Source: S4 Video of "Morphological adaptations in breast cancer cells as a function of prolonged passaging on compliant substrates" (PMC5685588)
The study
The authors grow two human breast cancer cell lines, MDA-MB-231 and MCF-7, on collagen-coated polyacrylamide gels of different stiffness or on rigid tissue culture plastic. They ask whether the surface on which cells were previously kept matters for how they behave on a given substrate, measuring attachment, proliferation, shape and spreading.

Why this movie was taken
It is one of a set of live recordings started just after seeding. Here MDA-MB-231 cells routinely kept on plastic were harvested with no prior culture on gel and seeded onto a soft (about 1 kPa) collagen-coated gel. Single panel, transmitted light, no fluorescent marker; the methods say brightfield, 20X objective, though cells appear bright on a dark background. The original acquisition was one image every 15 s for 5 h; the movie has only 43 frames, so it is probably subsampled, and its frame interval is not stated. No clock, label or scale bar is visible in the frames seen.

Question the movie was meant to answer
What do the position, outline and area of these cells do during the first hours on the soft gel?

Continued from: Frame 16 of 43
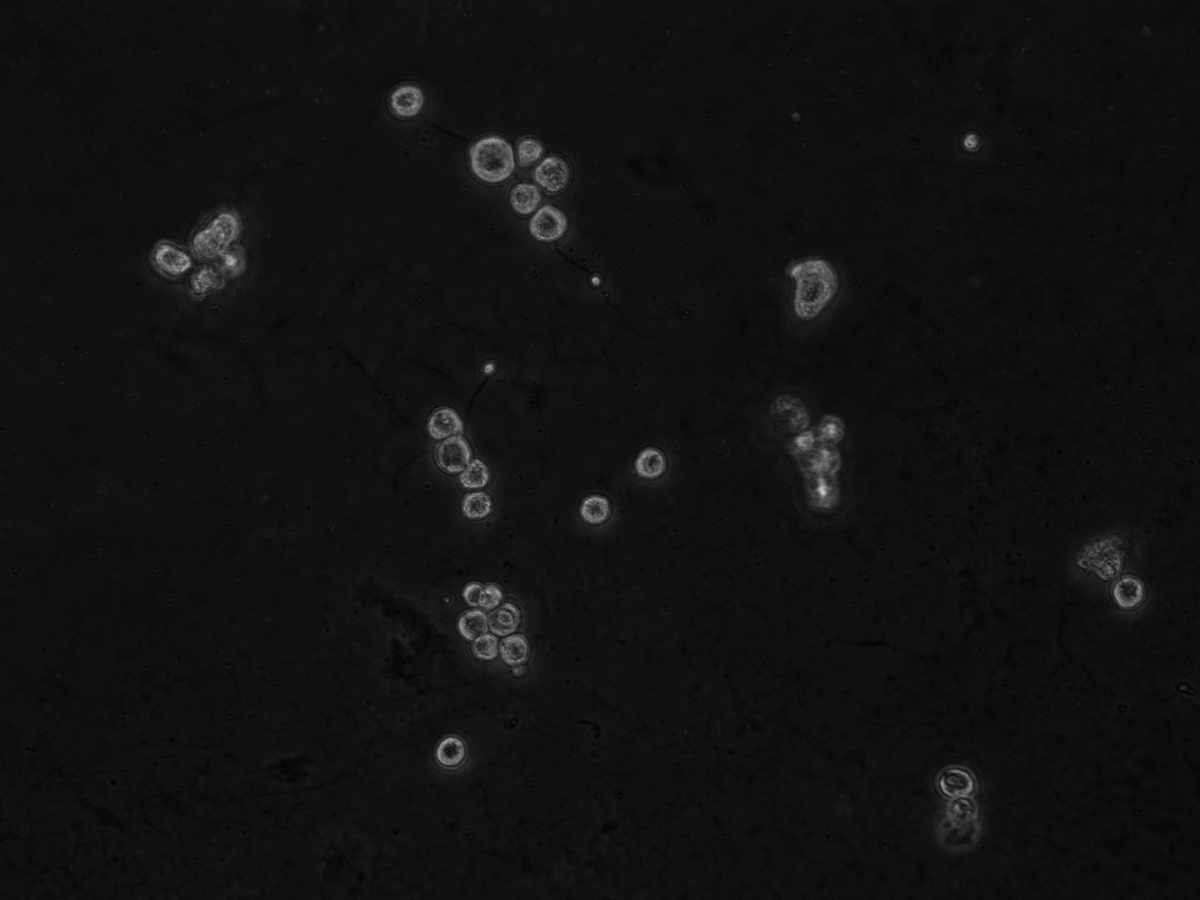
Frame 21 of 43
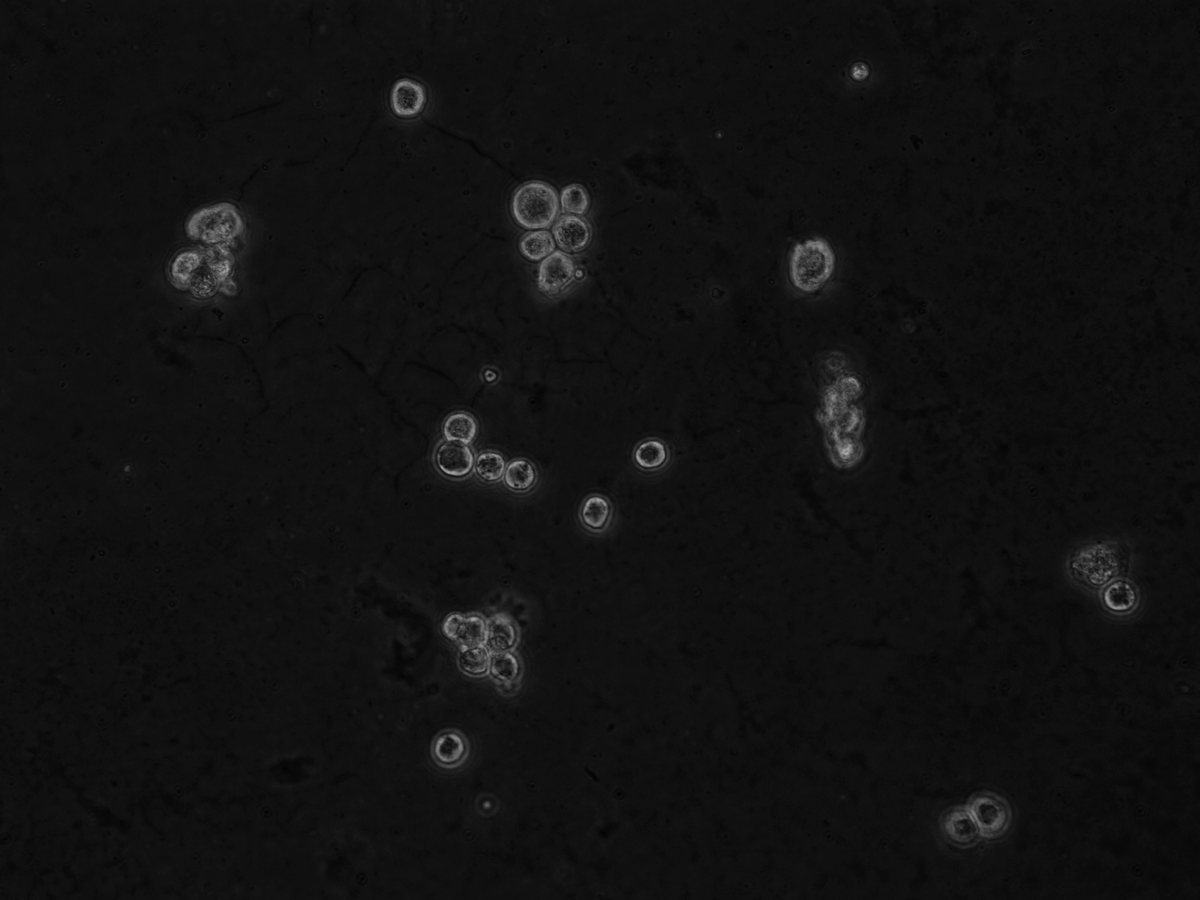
The large solitary cell is withdrawing the blunt corner that made it kidney-shaped and is now a compact oval, but it has not stayed in place: its body creeps about two-fifths of a diameter across the gel, continuing toward the end that was broad and lobed while the narrow end is drawn in behind. A broad front and a retracting rear suggest slow, bleb-like or amoeboid crawling under cortical contraction, although drift of a weakly held body could also do this. No lamella leads it.

Cohesion continues to dominate. The left-hand group draws its outlying cell in, the lower cluster overlaps more, and the right-hand clump packs into a narrow column. The central chain's upper pair largely holds while its lower two cells swing outward again, supporting passive hinging.

The upper row, now a five-cell clump, moves about one large-cell diameter along a dark line, mostly between frames 18 and 20, and meets a small particle that itself shifts slightly toward it. The clump's lowest cell then becomes pointed and ragged at that side. Traction on a collagen strand could explain this, but slow drift could too. Near the lower right edge, a blurred mass resolves into a rotating pair of round cells, so blur alone is poor evidence of damage.

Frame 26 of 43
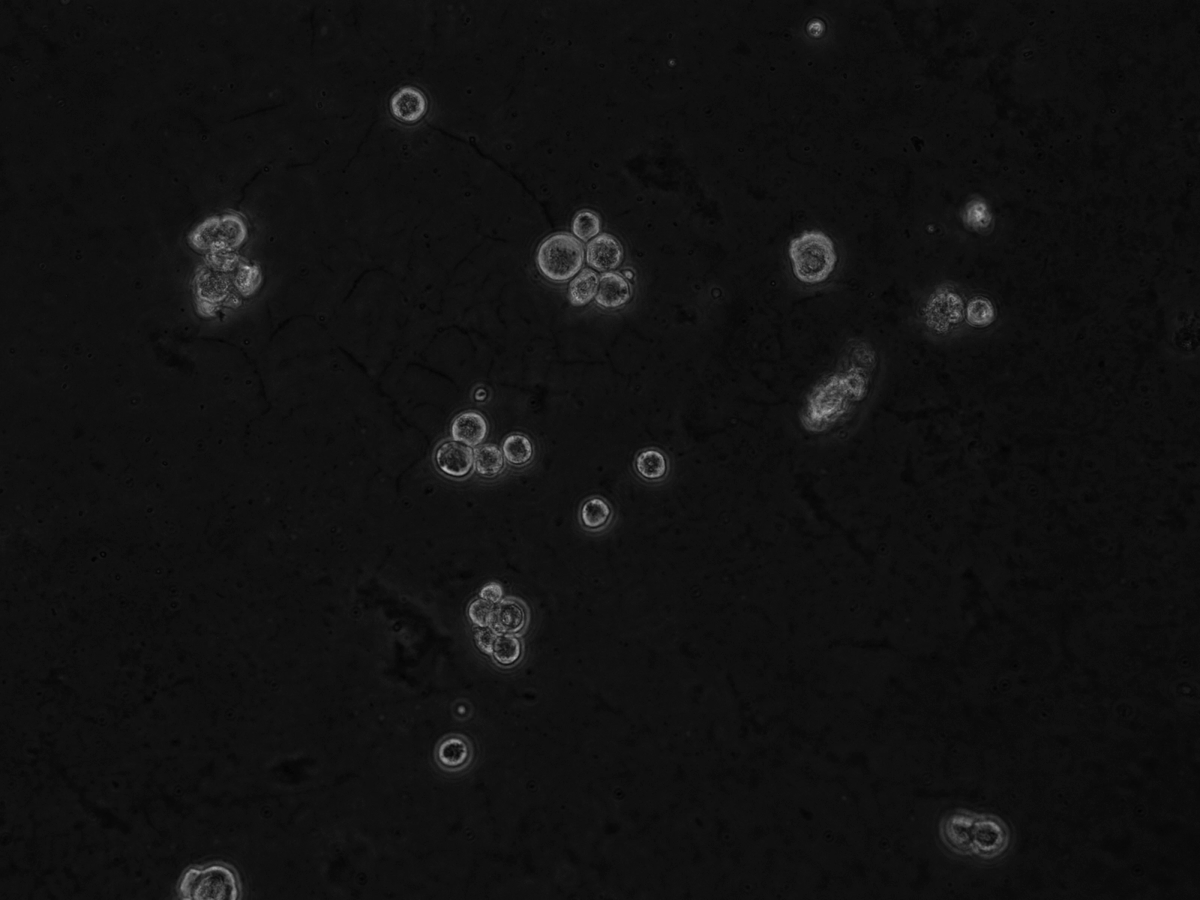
The collagen is now visibly sorting held from unheld cells. Late in the interval the ragged cell and its round partner, together with a small newcomer, jump several cell diameters the same way and then slow together, while two lone round cells nearby hardly move. Shared motion points to fluid transport; resistance to it suggests real, probably integrin-based anchorage. The held cells still stay tall and unspread.

The large solitary cell creeps about another fifth of a diameter in its earlier direction, then settles, becoming angular and then round again with a frilled edge. Since frame 13 it has travelled nearly one diameter across the gel in small steps while lone neighbours moved far less, which favours weak active movement, though the late transport runs partly the same way.

The upper clump shifts and turns in one early step, then just wobbles. Its pointed cell rounds up and the particle travels with it, so my traction-on-a-strand idea weakens.

The central chain's lower cells flip in and out about the anchored upper pair. The lower cluster turns while staying packed, but the left-hand group lengthens again, so compaction there is reversible. Its top now shows two bodies, perhaps overlapping cells drawing apart; division cannot be established.

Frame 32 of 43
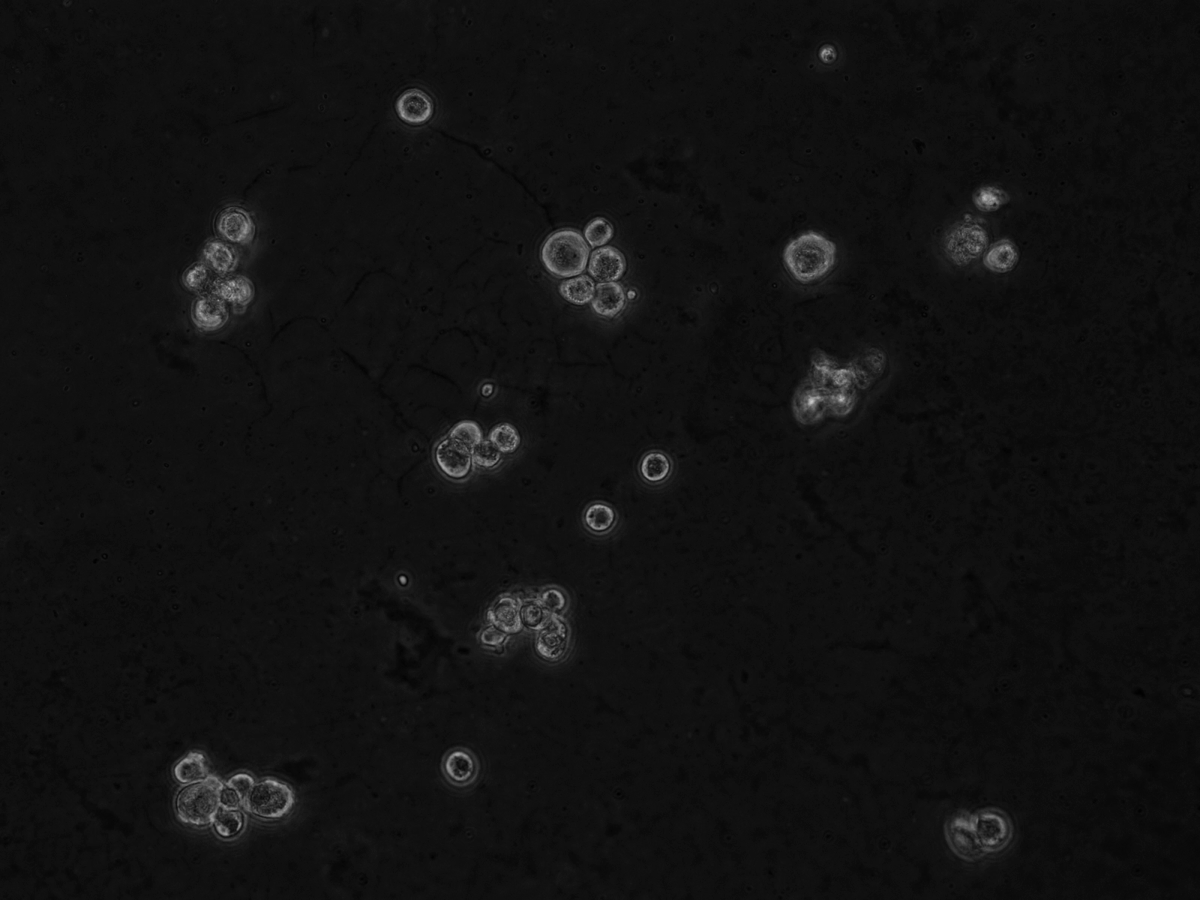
Cell-cell contacts are proving adjustable rather than steadily compacting. The lower cluster stays packed for most of the interval, then opens abruptly into an arch without visibly recruiting cells. The left-hand group unfolds into a zigzag chain, and the right-hand column loosens into a lobed clump. Weak contacts sliding or hinging, perhaps helped by cortical contractions and flow, would explain this; I overstated contact-driven compaction at frame 12. The left-hand group's opening favours overlapping cells drawing apart over division.

Transport still separates held from unheld cells. A multicellular cluster that had begun to edge over the border shifts fully into view at the lower left between frames 27 and 28, then creeps inward. The ragged cell and its partner move the same general way and close on the small newcomer, as a particle beside the lower lone cell is swept off while that cell barely shifts. This supports flow and some hold on the gel.

The large solitary cell has stopped creeping and remains rounded, and no cell shows a broad lamella, so holding onto soft collagen still has not led to spreading.

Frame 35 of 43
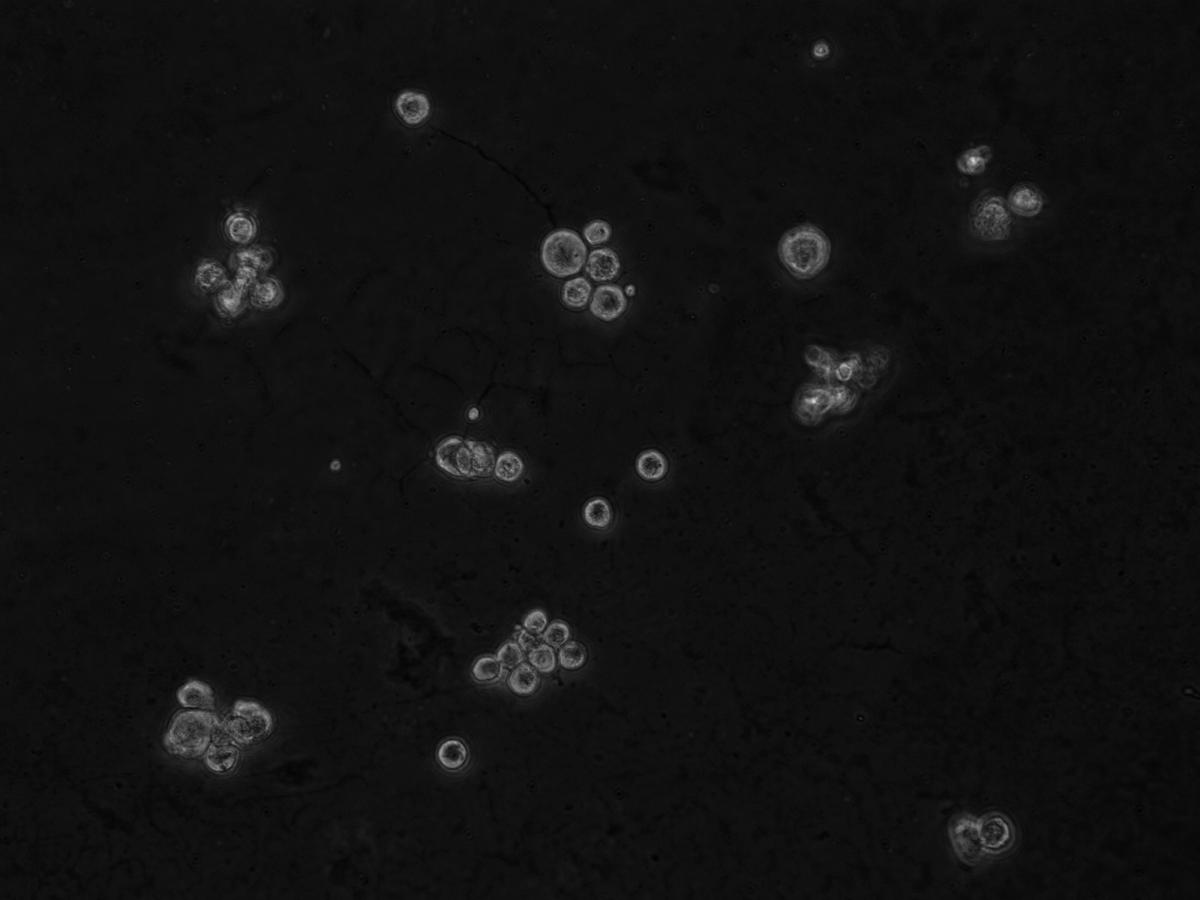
The lower cluster is rearranging by letting cells slide past one another: its arch draws out into a narrow column, then settles as a loose, single-layer patch in which about eight round cells can be told apart. My count of seven probably missed a cell hidden by overlap, though recruitment or division cannot be excluded. The left-hand group folds its zigzag back into a clump, with its top cell set slightly apart, so both opening and closing are reversible. Weak, mobile contacts, perhaps helped by cortical contraction, probably allow this.

The central chain straightens into a row as one of its upper pair swings in to overlap the large cell, so only the large cell now looks firmly held; I overstated the pair's anchorage.

The lower-left cluster advances steadily while the ragged cell, its partner and the small newcomer shift the same way, mostly late, again favouring flow. The lone round cells and large solitary cell move little and remain unspread; the latter's outline merely smooths.

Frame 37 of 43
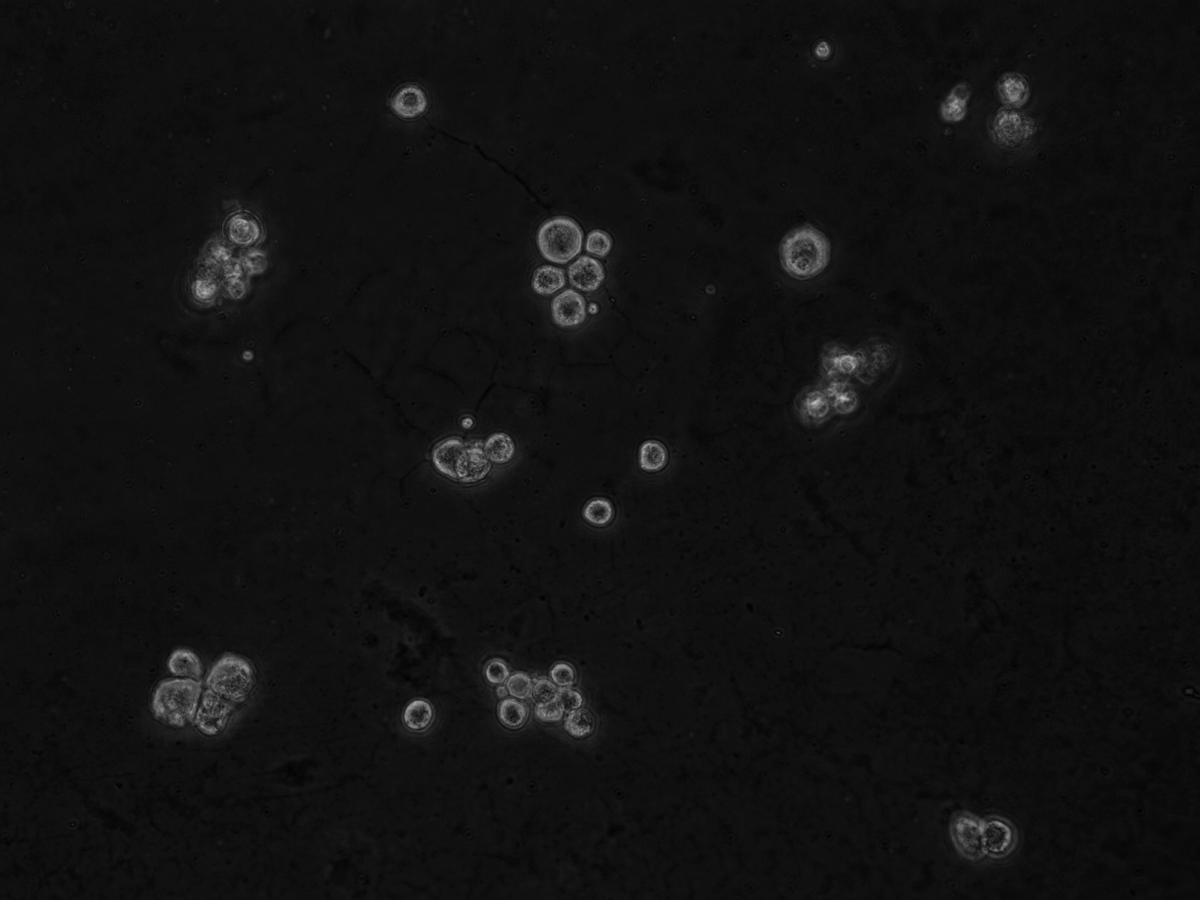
Cell contacts stay mobile, and the collagen's hold on some lone cells is proving less secure than it looked. The lower cluster folds into a short overlapping row, then reopens into a patch of about eight cells, fitting hidden overlap better than recruitment or division. A lone round cell beneath it holds still, then jumps more than a diameter late in the interval. It had slid in the same way before frame 16 and then rested for about twenty frames, so it appears to catch and release, and stillness alone did not prove stable adhesion; I leaned on it too readily.

The lower-left cluster shifts in roughly the same direction at that time, and the ragged trio moves that way mostly early, so flow remains likely though not uniform. In the lower-left cluster, neighbours now meet along straighter borders, perhaps through growing contacts or compression.

The five-cell clump rotates with its particle, while the central chain's end cell pivots about the held large cell. The large solitary cell stays put, slightly angular; none has a lamella.

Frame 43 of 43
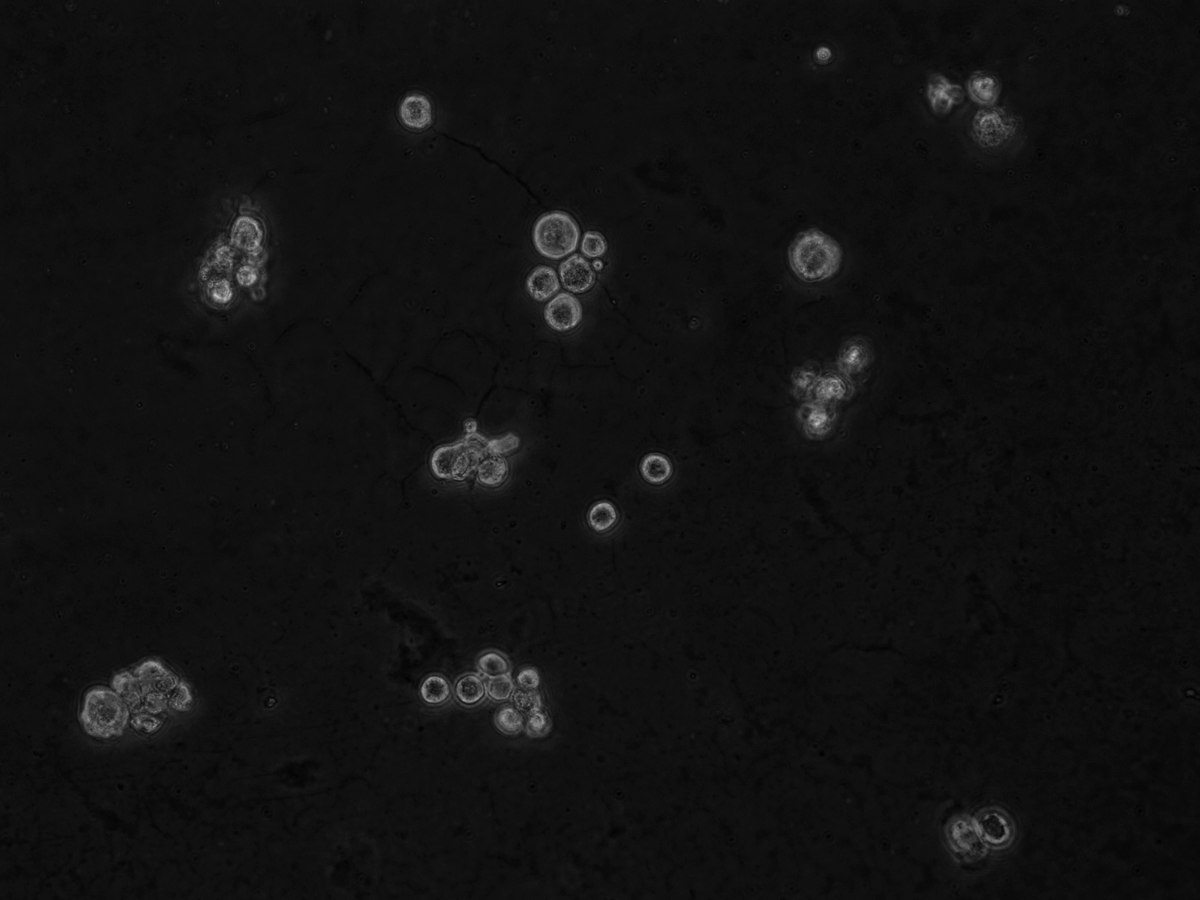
The cells finish the recording still compact: the collagen gives them at best local holds, and cell-cell contacts keep rearranging. In the central chain, a previously hidden cell emerges and the members pack around the large held cell. In the last frame one cell abruptly puts out a blunt, finger-like extension. A large bleb or a cell squeezed into a new shape could produce it, and its persistence cannot be tested. The particle beside this group now touches it, by drift or pulling. The well-held lone cell above the five-cell clump pushes out a blunt point at frame 38, becoming teardrop-shaped, and is round again by frame 41, so a cell that keeps its place can protrude without going on to spread.

The lower-left cluster reverses its earlier advance, mainly after frame 39, and its straight borders give way to a lumpy packing, so those contacts were not stably maturing. It moves outward while the nearby lone cell shifts the opposite way and nearly meets the lower cluster, so my single-direction flow picture was too simple; local eddies or weak active movement could contribute.

The large solitary cell remains round and nearly in place. With no broad lamella anywhere, brief shape changes and repositioning have not become sustained spreading on this soft gel.

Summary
MDA-MB-231 cells moved from plastic to soft collagen gel remain in an early, weakly attached state. Integrin-collagen bonds probably hold some cells, while cortical tension keeps all of them tall and compact. Frame interval is not stated, so times are frame numbers. In frames 1-5, loosely held round cells are displaced by up to several cell diameters, probably by flow, and gather against cells that stay put. From about frame 7 to 21, contacts draw chains into clumps. The large solitary cell becomes pear- and kidney-shaped (frames 13-16), creeps nearly one diameter toward its broad end by about frame 25, and rounds up there. From frame 26 to 37, clusters open, fold and slide, showing that their contacts are mobile; some lone cells barely move while nearby bodies are swept along, although one that had slid early jumps again. By frame 43 most cells sit in groups, one cell of the central group has put out a blunt extension, and no cell has formed a broad lamella.

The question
The movie answers largely. Position: cells shift widely early (frames 1-4); later two central lone cells and the one above the upper clump keep their places, the solitary cell makes one slow shift (frames 13-25), and groups rotate, drift or rearrange. Outline: most cells stay round, with transient changes, clearest in the solitary cell at frame 16 and an upper lone cell at frame 38. Area: there is no sustained increase. The solitary cell's projected area is only about 9% larger at frame 43 than at frame 1, and the area covered by all cells is essentially unchanged, though overlap and cells entering or leaving blur that total. The same total rises by roughly half in the companion movie of plastic-kept cells on plastic, and by about a quarter for cells pre-adapted to 1 kPa gel and replated on 1 kPa gel; many cells there visibly flatten. So 1 kPa does not by itself prevent spreading in this system, and the contrast fits an effect of culture history. It rests on single recordings with unstated frame intervals, so it does not prove one. Plastic-kept cells on 103 kPa gel also start round, mobile and grouped, then some spread, so early grouping is not specific to soft gel. Active migration cannot be cleanly separated from flow, nor firm attachment from mere resting; in other work this line attached efficiently to collagen gels of all stiffnesses within six hours but spread less on very soft ones (PMC2944843).

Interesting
1. Cells group despite the line's known lack of E-cadherin; it is described as lacking classical cadherins altogether (PMC2656544). Flow could bring them together, and CD44 on touching cells, which aggregates this line in suspension (PMC9949249), matrix or sticky debris could hold them. Grouping is clear; its cause is uncertain. Blocking or deleting CD44, adding DNase, or varying flow and seeding density would test this.

2. The large solitary cell polarises, creeps nearly its own diameter and rounds up without ever flattening (frames 13-25). This could be amoeboid, contractility-driven crawling on limited adhesion, or passive drift of a deforming body. I am sure of the shape change and the shift, not of the mechanism. Actin and myosin reporters, with blebbistatin or ROCK inhibition and tracer beads in the medium, would test it; a DNA marker would check whether this large cell is polyploid.

3. Small particles lie along dark lines near the upper and central groups (frame 16); one joins the upper clump by frame 20 and the other touches the central group by frame 43. Cells might be pulling collagen strands, but drift is equally plausible, and the lines come and go with focus, so their visibility says nothing about force. Labelled collagen and embedded beads for traction microscopy would decide.

